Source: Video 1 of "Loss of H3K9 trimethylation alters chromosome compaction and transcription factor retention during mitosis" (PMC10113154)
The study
The authors ask how the repressive histone mark H3K9me3, made by the enzymes Suv39h1 and Suv39h2, affects mitotic chromosomes and the proteins bound to them, in mouse embryonic stem cells (ESCs) and fibroblasts.

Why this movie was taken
It is the vehicle (DMSO) control for a companion movie of cells treated with 100 nM chaetocin, a Suv39h1 inhibitor. Wild-type mouse ESCs express the transcription factor Esrrb fused to tdTomato from its endogenous gene. They had DMSO for 24 h before imaging; the DNA dye SiR-DNA was added 30 min before. Three panels show the same field: left green, middle red, right merge. Red is SiR-DNA (caption); green is not named but should be Esrrb–tdTomato. Wide-field z-stacks (2 µm steps, ×100 objective) were taken every 2 min and deconvolved; whether the movie shows one plane or a projection is not stated. Printed clock (h:min:s) runs 00:00:00 to 04:38:00, 140 frames. Scale bar 5 µm.

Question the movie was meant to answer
Where is Esrrb relative to DNA in control cells, in interphase and during any division, and does its signal change over time?

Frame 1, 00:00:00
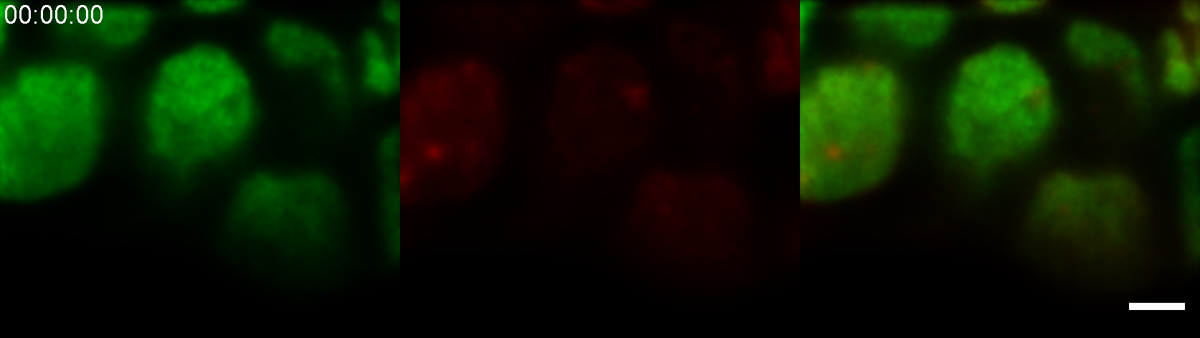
These are mouse embryonic stem cells packed in a colony, and all the clearly visible nuclei are in interphase: rounded, roughly 9 µm across for the central one, with no condensed chromosomes. Esrrb, an orphan nuclear receptor that binds DNA and sustains the pluripotency network, fills these nuclei and is faint in the surrounding cytoplasm, as expected for a factor imported through an intact nuclear envelope. Its signal is finely uneven, probably reflecting richer and poorer chromatin regions. SiR-DNA is dim, perhaps because the dye is still entering cells after 30 min, but it picks out a few compact foci. These are probably chromocentres, clusters of pericentromeric satellite DNA where Suv39h1/2 normally deposit H3K9me3. At the focus near the edge of the central nucleus, Esrrb appears reduced, consistent with most of it occupying the more open chromatin. Neighbours differ in Esrrb brightness, which could reflect real expression differences or nuclei lying at different depths.

The test comes at division, when the envelope breaks down and chromosomes compact. Many transcription factors then leave DNA, whereas Esrrb is known from other work to stay bound as a mitotic bookmark. With Suv39h1 uninhibited, these vehicle-treated cells set the baseline for how much Esrrb chromosomes retain.

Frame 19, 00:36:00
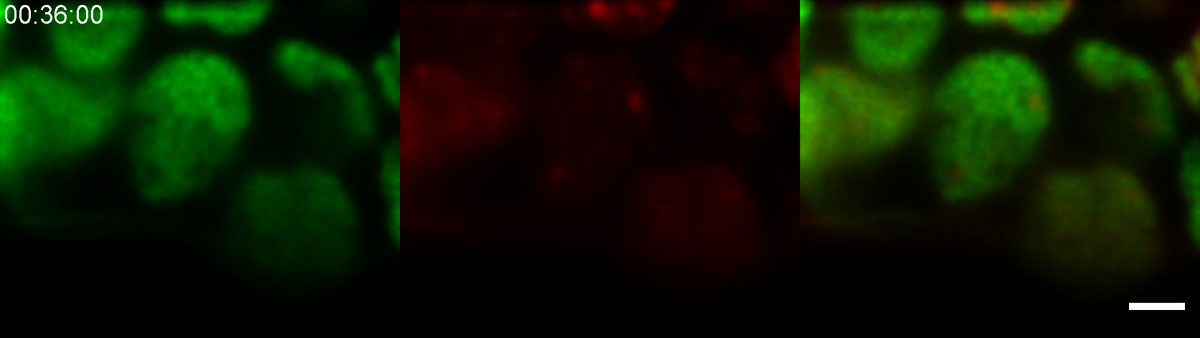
The cells remain in interphase: Esrrb stays in the nuclei throughout, and no clearly visible nucleus condenses its chromosomes or loses its boundary. What changes is nuclear shape and position, as expected in a crowded colony where motile cells push on soft ESC nuclei. The central nucleus appears to lengthen from about 9 to 13 µm as a dimmer, Esrrb-containing region emerges below it. This could be a lobe rotating into focus or a second nucleus overlapping it; one focal plane cannot separate these. The left nucleus tapers and blurs and its DNA foci fade, so it is probably leaving focus rather than losing heterochromatin.

The central nucleus keeps its edge focus throughout, consistent with a stable chromocentre. A nucleus at the top edge now shows bright SiR-DNA patches, either chromocentres entering focus or early condensation. Elsewhere SiR-DNA has not risen generally, which weakens my earlier suggestion that slow dye entry explains its dimness.

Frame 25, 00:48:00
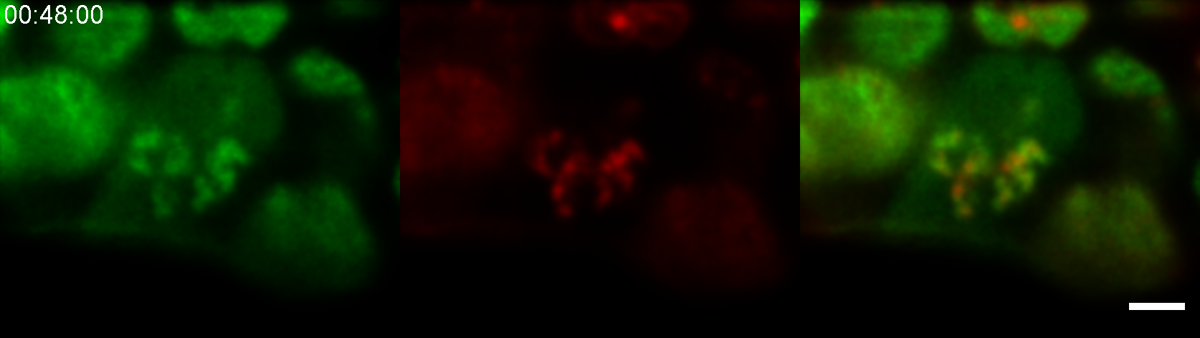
The central cell enters mitosis, releasing much of its Esrrb while the rest stays on its chromosomes. From about 00:42 its chromatin condenses into threads, and by 00:46 separate chromosomes surround darker spaces, probably former nucleolar regions. Condensins are probably driving this compaction, which also brightens SiR-DNA by concentrating DNA.

By 00:48 the cell is in prometaphase: the nuclear outline is gone and the chromosomes sit in clumps toward the lower side, probably as microtubules capture and move them, with some perhaps out of focus. Esrrb now also fills the cytoplasm, so the envelope probably opened between 00:46 and 00:48 and released an unbound pool. The chromosomes remain about twice as bright in Esrrb as the cytoplasm, as expected for mitotic bookmarking. Esrrb relative to SiR-DNA nevertheless falls two- to threefold in this step, so the retained pool is probably a minority, unless the dye also labels condensed DNA more strongly.

Before condensing, the bright and dim regions became one continuous nucleus, favouring my lobe explanation over an overlapping neighbour. The top-edge nucleus remains uncondensed, so its bright SiR-DNA patches are more likely chromocentres.

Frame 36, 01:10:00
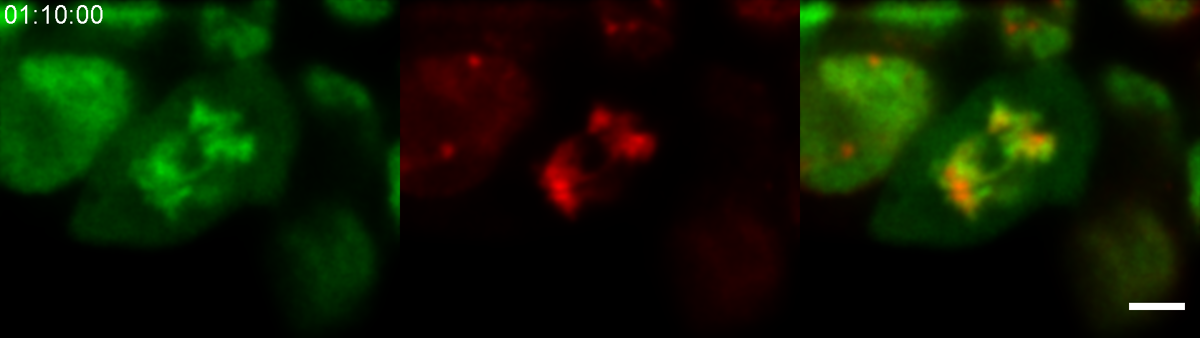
The cell aligns its chromosomes and then separates them, with Esrrb attached throughout. By 00:52 they form a rough plate, seen edge-on and tightened by 00:56, which holds until 01:04, probably while kinetochore attachments satisfy the spindle checkpoint. At 01:06 the chromosomes stretch into parallel threads across the former plate, probably early anaphase after separase cleaved cohesin. By 01:08–01:10 two masses lie about 6 µm apart, with thin strands between them, either trailing arms or unresolved sister DNA. Anaphase thus starts about 16–20 min after envelope breakdown. The cell lengthens along the division axis, without a clear furrow.

Chromosomal Esrrb stays two to two-and-a-half times brighter than the cytoplasmic pool, but it is uneven. SiR-DNA-rich, Esrrb-poor patches lie inward on the plate, then toward the poles. Because the patches lead in opposite directions in the two sets, this cannot be a shift between the two channels. Mouse chromosomes have centromeres near one end, so these are probably pericentromeric regions, with more Esrrb on the arms.

The left nucleus's DNA foci have returned, supporting the focus explanation.

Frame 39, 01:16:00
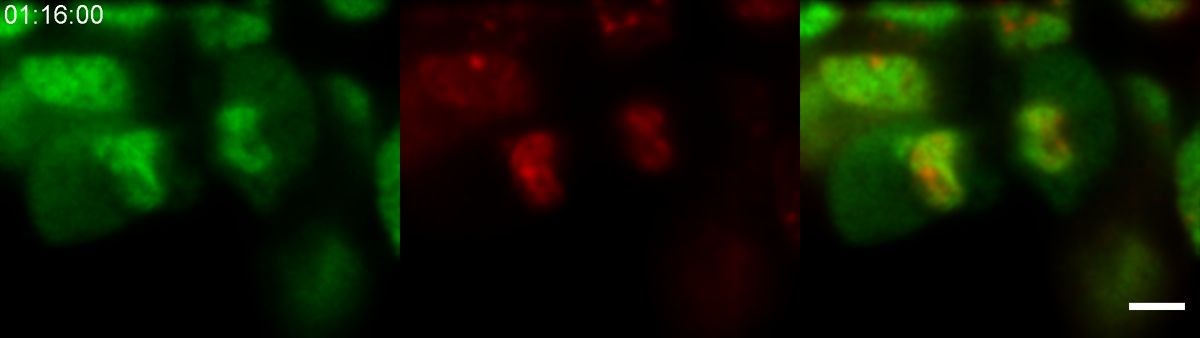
The cell now completes segregation and pinches in two, passing from late anaphase into telophase with Esrrb still on both sets of chromosomes. At 01:12 the strands between the masses have shrunk to, at most, a very faint SiR-DNA arc along one side, and by 01:14 none is resolved. Most were therefore probably trailing arms, although a thinner chromatin thread could remain. The sets move from about 6 to 10 µm apart, probably as the central spindle elongates. The cell's flanks indent between them at 01:12, a cleft nearly divides the cell by 01:14, and by 01:16 a dark gap separates the daughters. Furrowing takes only a few minutes, presumably by actomyosin ring constriction; a thin midbody link could remain unseen.

Each set rounds into a compact, curved mass. SiR-DNA-rich, Esrrb-poor patches still lie mainly poleward, with Esrrb-rich chromatin facing the sister, supporting centromere-led movement with arms behind. The right set dims at 01:14 and recovers, so that is focus, not Esrrb loss.

Both daughters keep a cytoplasmic Esrrb haze, so import through re-forming envelopes has not yet visibly cleared this pool.

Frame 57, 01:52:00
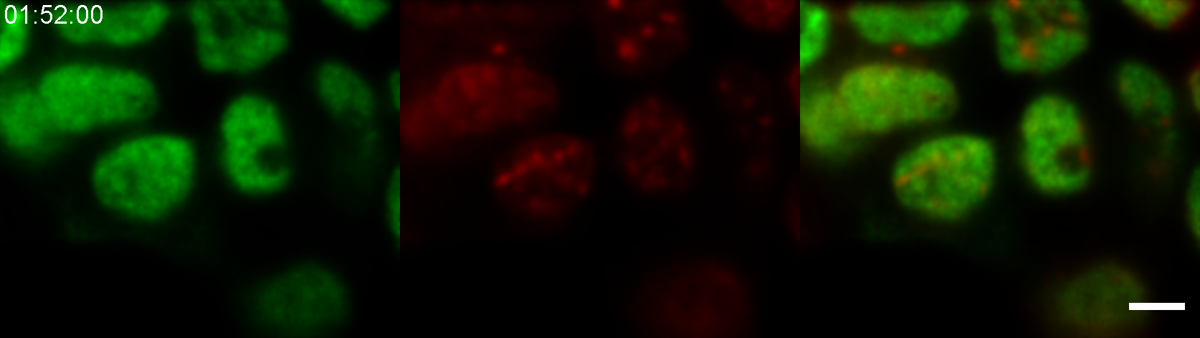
Both daughters leave mitosis and rebuild G1 nuclei, with Esrrb on the chromatin throughout. At 01:18 the left daughter pushes out a protrusion several micrometres long beside the cleavage site; its tip swells into a bleb by 01:20 and is drawn back by 01:24. Cytoplasmic Esrrb makes it visible, but no SiR-DNA enters it. It is probably pressure escaping through weak cortex during cytokinesis.

The left daughter then opens from a curved chromosome mass into a smooth-edged nucleus by about 01:28–01:34 and reaches roughly 9 by 7.5 µm by 01:52, probably as chromatin decondenses and imported proteins swell it. The cytoplasmic Esrrb haze halves by about 01:36–01:38 and is almost gone by 01:48–01:52, while Esrrb fills the nuclei more evenly. Import through a resealed envelope best explains this, although degradation or the cells flattening could contribute. The right daughter blurs and then sharpens, so its dip is focus.

SiR-DNA disperses from dense patches into a dimmer network, then smaller foci, some in a row across the left nucleus, probably pericentromeric regions not yet regrouped into large chromocentres. Esrrb-poor, SiR-DNA-poor holes persist in the left daughter from 01:28 and open later in the right, some bordered by DNA foci; these are probably re-forming nucleoli. Smaller gaps already present at 01:18 may be spaces between chromosomes.

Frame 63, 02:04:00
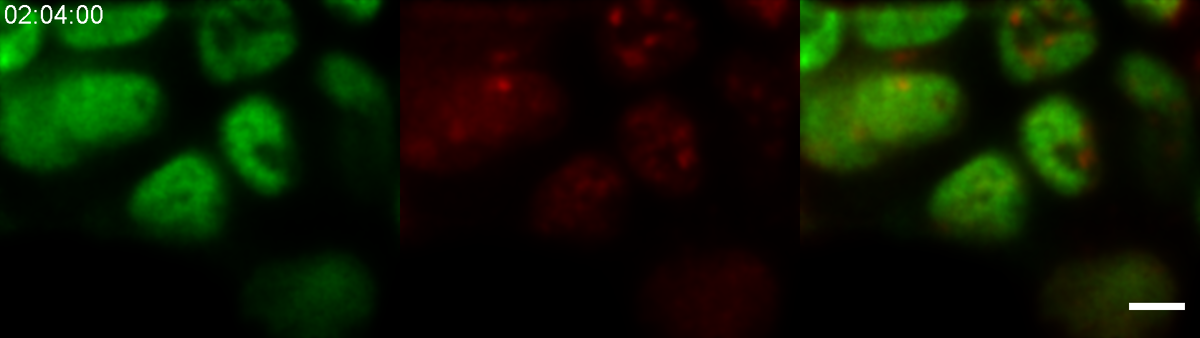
Both daughters are in early G1, keeping Esrrb concentrated in their nuclei with little cytoplasmic haze, so the recovered nuclear pool is holding steady. The left daughter drifts steadily by about 3.5–4 µm toward its sister's side, while the sister stays in place, and its nucleus changes from an oval to a tapered wedge. Post-mitotic spreading or pressure from neighbours probably moves and deforms this soft nucleus, although tilting could contribute.

Its row of SiR-DNA foci breaks up at 01:54 and is gone by 01:56. That is too abrupt for heterochromatin remodelling, and both SiR-DNA and Esrrb dim slightly at the same step, so the nucleus has probably rotated or shifted in depth.

In the right daughter, the Esrrb-poor hole changes from a rounded notch to a slanting slit, and SiR-DNA foci along its outer side become clearer from 02:00. This supports a nucleolus bordered by pericentromeric heterochromatin, though turning could also produce the change. The top-edge nucleus still shows bright DNA foci beside Esrrb-poor spaces without condensing, further favouring interphase chromocentres.

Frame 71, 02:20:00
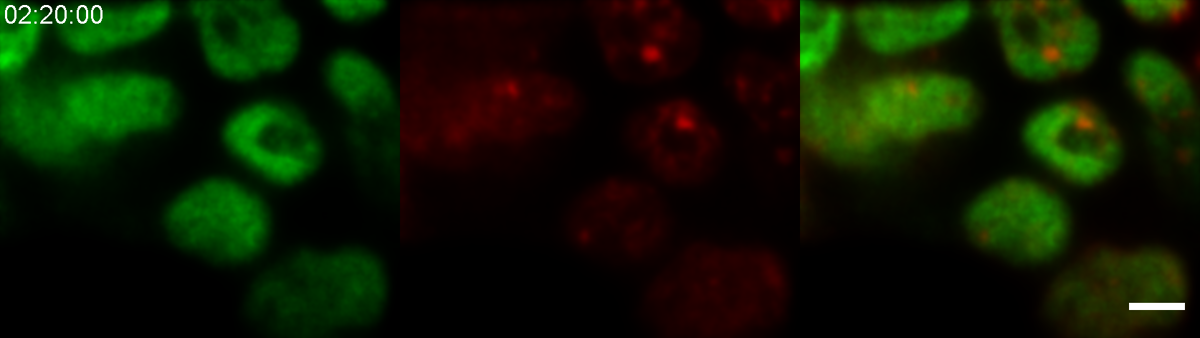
The daughters remain in early G1 with Esrrb in the nucleus, while the right daughter's nuclear compartments become clearer. Its Esrrb-poor slit opens by 02:10–02:14 into a rounded cavity, and Esrrb-rich chromatin curves around it, nearly enclosing it by 02:20. SiR-DNA is also low in the cavity and forms a broken rim around it, strengthening the nucleolus interpretation. The foci beside it give way to one dominant focus, perhaps as pericentromeric regions cluster into a chromocentre. However, this nucleus also changes orientation, and the top-edge nucleus, which has not divided here, similarly comes to show one dominant focus. Turning or a depth change could therefore explain both.

The left daughter shifts about 4 µm to lie below its sister, and its nucleus rounds from a wedge into an oval. That reversal fits elastic recovery or renewed turning of a soft nucleus, probably under pressure from neighbours or during cell spreading. Its Esrrb becomes slightly dimmer and more even without cytoplasmic haze returning, so a focus change is likelier than release from the nucleus.

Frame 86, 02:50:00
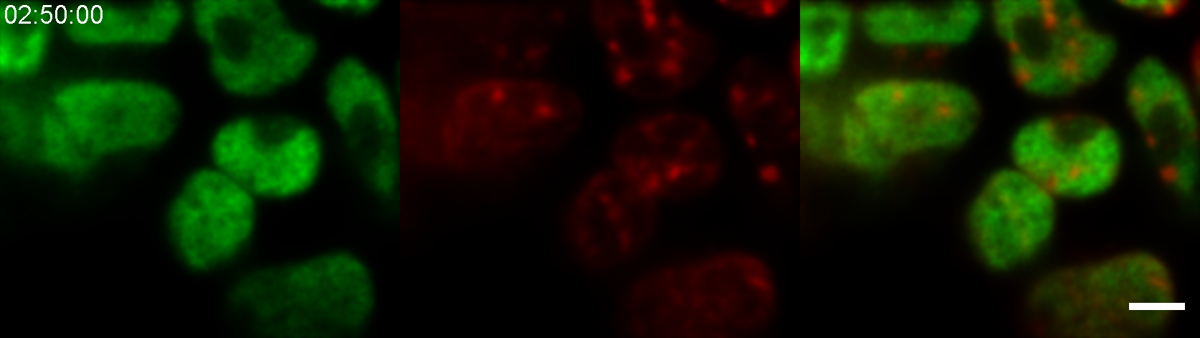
The daughters stay in G1 with Esrrb nuclear, but their nuclei draw together and a thin link containing DNA appears between them. By 02:40 the left nucleus has a point facing its sister. At 02:42 a strand carrying both Esrrb and SiR-DNA spans the gap, each roughly twice as bright as on either side. It shortens and thickens, and by 02:50 the nuclei abut with a SiR-DNA-rich wedge where it met the right nucleus. Because the cytoplasm holds little Esrrb, this is probably a drawn-out nuclear tether around a residual chromatin bridge, though two nuclear tips drawn toward each other remain possible. No strand was resolved after 01:14, so an earlier thread would have been too thin or out of focus. In other work, light acting on SiR-DNA tangles sister chromatids and causes anaphase bridges in human cells (PMC10509460), so the dye may have contributed. Naive ESC sisters also stay joined by cytoplasmic bridges long after division (PMC7594744), which could hold these cells together, though neighbours may push them.

The right daughter's probable nucleolus shifts from the centre to the nuclear margin farthest from its sister by 02:40. The dominant SiR-DNA focus moves with that side and fades, while bright patches appear opposite, at the base of the strand, from 02:40–02:42. This favours nuclear turning or a depth change over the chromocentre clustering I suggested. The top-edge nucleus likewise goes from one dominant focus to several without dividing.

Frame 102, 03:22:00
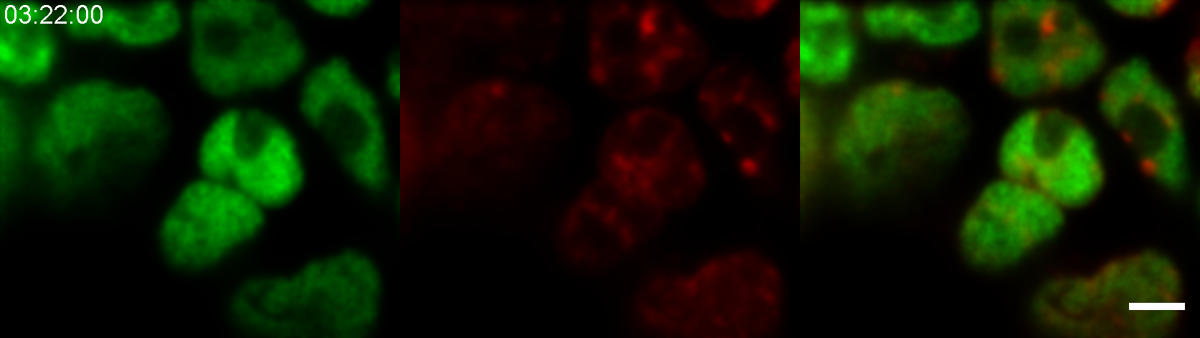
The daughters remain in G1 with Esrrb nuclear and no general loss of signal, and their nuclei stay pressed together for the whole half hour. Contact hides the strand that joined them, so a residual chromatin bridge, late abscission and crowding all remain possible.

The right daughter's probable nucleolus holds its place at the margin away from its sister, so this nucleus has probably stopped turning appreciably. On the sister-facing side, the SiR-DNA-rich wedge where the strand entered becomes an Esrrb-poor cleft, clear by 02:56, giving the nucleus a two-lobed look. The cleft and the chromatin around it are the most SiR-DNA-rich part of this nucleus. It is therefore probably Esrrb-poor heterochromatin, perhaps chromatin gathered at the base of the tether, rather than simply an envelope fold; pressure from the sister could still indent it.

The left daughter's nucleus repeatedly changes between oval and tapered shapes while keeping a row of DNA foci, consistent with external forces deforming a soft nucleus. The lowest neighbour develops a curved Esrrb-poor groove, either a fold or a nucleolus entering focus. No cell visibly enters mitosis.

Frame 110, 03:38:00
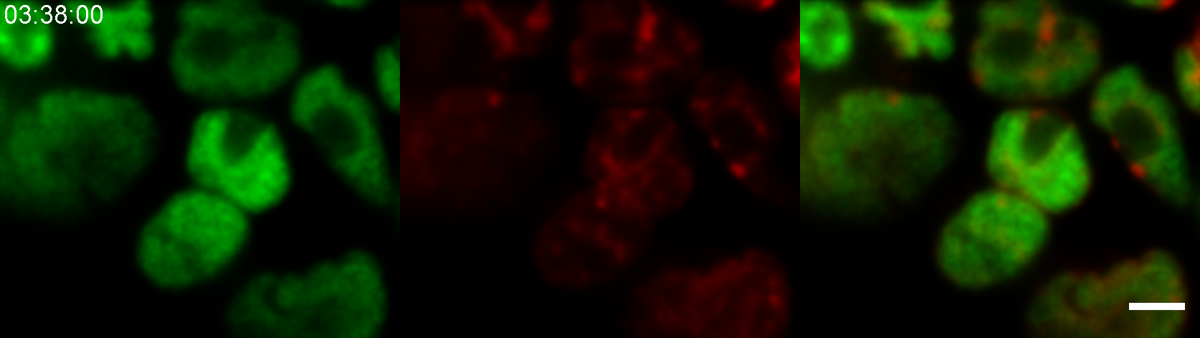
A second cell condenses its chromatin, with Esrrb still on it, but whether this is mitosis or early death is unclear. It lies at the top edge, just left of the nucleus I have been following there. Its flattened nucleus indents by 03:28 and appears fuller by 03:30, with Esrrb-poor spaces. From 03:32 its chromatin coarsens, and by 03:36–03:38 it has become a few thick, finger-like clumps with stronger SiR-DNA. Prophase could do this through condensins, yet the thin separate threads of the first cell's prophase are missing, so apoptotic chromatin condensation is a real alternative. Esrrb follows the projecting arms, while some SiR-DNA-rich parts hold less of it. No clear cytoplasmic Esrrb haze is visible, so envelope breakdown remains uncertain, especially as the field edge cuts off the cell.

The G1 daughters retain nuclear Esrrb and shift slightly together, still touching. In the right daughter, the sister-facing cleft shallows while the probable nucleolus widens against the opposite margin, with a thin SiR-DNA rim. The two-lobed look was therefore temporary, through chromatin rearrangement, relaxation or slight turning.

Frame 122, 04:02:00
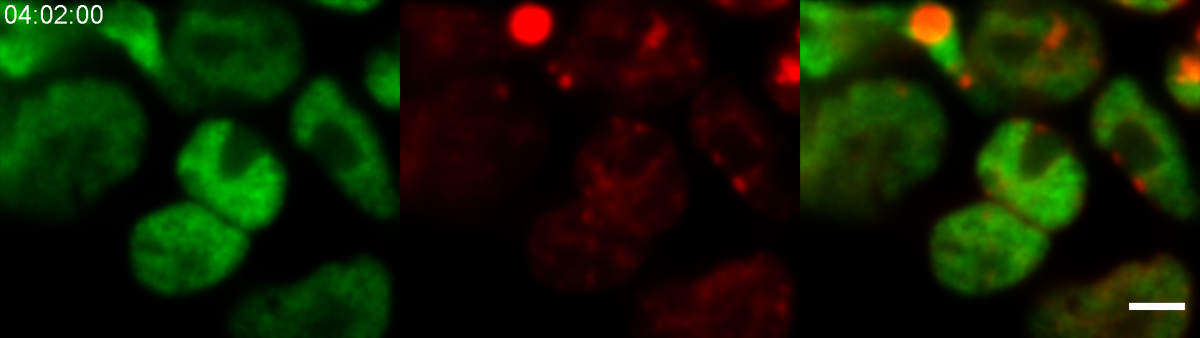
The cell condensing at the top edge now appears to be dying, probably by apoptosis. Its finger-like chromatin merges into a patch by 03:46 and, by 03:54, into an intensely SiR-DNA-bright body; at 04:02 this is a smooth sphere about 3.5–4 µm across with small DNA-containing bodies nearby. Chromosomes heading for anaphase would instead be expected to form a plate and then paired sets, and neither appears. Caspase-driven chromatin collapse and nuclear fragmentation (pyknosis and karyorrhexis) fit best, and greater dye entry could add to the brightness. The 03:38 clumps were therefore either early apoptotic condensation or a mitosis that failed, so they should not count as a second example of bookmarking. Esrrb now also fills a DNA-poor tapering extension beside the sphere, suggesting it has escaped the collapsing chromatin.

The trouble may not be confined to this cell. At the right edge, a nucleus that has come partly into the field shows a dense SiR-DNA mass from about 03:46; this could be collapsing chromatin or a region newly in view. In the upper-left neighbour the nuclear border softens by about 04:00, with Esrrb spreading beyond it, through either leakage or defocus.

The G1 sisters look healthy: Esrrb stays nuclear, the right daughter's probable nucleolus persists at its margin, and their contact flattens slightly. Whether the death is spontaneous or caused by light and dye cannot be told.

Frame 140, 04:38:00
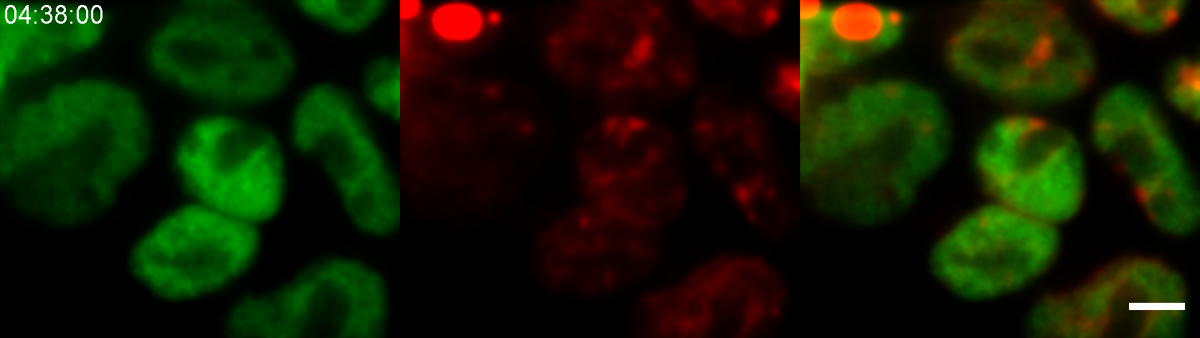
The dying cell keeps fragmenting, and its upper-left neighbour may now be dying too. At 04:14 the SiR-DNA-dense sphere carries a tail beside a separate elongated body. By 04:20 the Esrrb-containing extension has withdrawn, and the main body moves about 6 µm toward that neighbour by 04:38. In the neighbour's own area, Esrrb has become diffuse, and a faint SiR-DNA cloud sharpens between 04:10 and 04:18 into rounded, very bright bodies about 2 µm across. They appear in place rather than travelling from the sphere, so they could be this neighbour's collapsing chromatin, or fragments of the first cell coming into focus or being engulfed; overlap cannot separate these. The first body's drift could reflect cortical contraction or pushing by neighbours.

The G1 sisters remain touching with Esrrb nuclear and no clear loss. From about 04:14 the left daughter develops a long Esrrb-poor slit, probably a nucleolus enlarging or turning into focus. Chromatin more nearly encloses the right daughter's nucleolus, with DNA foci along its outer side. Two Esrrb-poor spaces in the large left nucleus become one trough, perhaps nucleolar fusion or a focus change.

The control baseline therefore rests on one completed division: part of the Esrrb stayed on chromosomes, mostly outside DNA-dense pericentromeric patches, then nuclear Esrrb recovered in G1 and persisted.

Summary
Esrrb binds DNA and supports pluripotency in these ESCs. In interphase it is concentrated in the nucleus, but sparse in probable nucleoli and at some SiR-DNA foci, probably chromocentres. One cell divides completely. Its chromatin condenses from about 00:42, and a cytoplasmic Esrrb haze by 00:48 implies envelope breakdown, yet Esrrb stays about twofold enriched on chromosomes. They form a plate by 00:52–00:56, begin separating around 01:06 and lie in two daughters by 01:16; the left daughter briefly blebs at 01:18–01:24. As the daughters rebuild nuclei, the haze halves by about 01:38 and is almost gone by 01:52, probably through import. Esrrb then remains nuclear through about three hours of G1, while probable nucleoli form and the sister nuclei turn and deform. A strand containing DNA and Esrrb links them at 02:42, and they press together from 02:50. At the top edge, another cell condenses its chromatin from 03:32, but it collapses into a dense sphere by 04:02 and fragments, so it is probably apoptotic rather than a second mitosis. Its upper-left neighbour may follow.

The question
For location, the movie gives a clear answer in one division. Esrrb is nuclear in interphase (00:00), enriched on chromosomes with a dimmer cytoplasmic pool from prometaphase to telophase (00:48–01:16; clearest at 01:10), and nuclear again by 01:52. On chromosomes it is uneven, weaker in SiR-DNA-rich patches.

For change over time, the answer is partial. Retention is incomplete: when the envelope opens, Esrrb relative to SiR-DNA falls two- to threefold and much of the protein fills the cytoplasm; the ratio recovers partly by early G1. From metaphase through anaphase, chromosomal Esrrb then holds steady. The daughters dim by about a fifth near 02:20, recover, and end at 04:38 within about 10% of their 01:52 brightness. The top-edge neighbour dims by over a third across the movie, but focus and bleaching prevent reading any of this as changed protein amount. One focal plane cannot give the bound fraction, and any effect of Suv39h1 inhibition requires matched measurement of the chaetocin movie.

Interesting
1. Esrrb-poor, SiR-DNA-rich patches lead toward the poles at 01:10, in opposite directions in the two sets, which rules out a channel shift. They may be pericentromeric satellites that exclude Esrrb or lack its binding sites. The pattern is fairly certain, their identity moderately so, because SiR-DNA, a Hoechst derivative, probably favours AT-rich DNA such as mouse satellites. Major-satellite FISH with H3K9me3 staining, in wild-type and Suv39h-null cells, would test this.

2. A strand containing Esrrb and SiR-DNA joins the sisters at 02:42, before their nuclei abut, and leads to a SiR-DNA-rich patch in the right nucleus. It is probably a nuclear tether around a residual chromatin bridge; delayed abscission, known in naive ESCs (PMC7594744), may also hold the cells together. Confidence is moderate, because the strand is short and lies between two bright nuclei. SiR-DNA under illumination causes anaphase bridges in human cells (PMC10509460), so repeating this without the dye matters. Imaging lamin B1, a membrane marker and a midbody marker, then cutting the link by laser, could distinguish these from crowding.

3. In the dying cell, Esrrb lies on clumped chromatin at 03:38 but fills a DNA-poor extension at 04:02. Chromatin collapse may release Esrrb. The upper-left neighbour likewise shows diffuse Esrrb before dense DNA bodies appear in its area at 04:14–04:18. Confidence is low, because the field edge cuts off the cells and they overlap. Caspase and membrane reporters, with dose-matched light and no-dye controls, would test this.

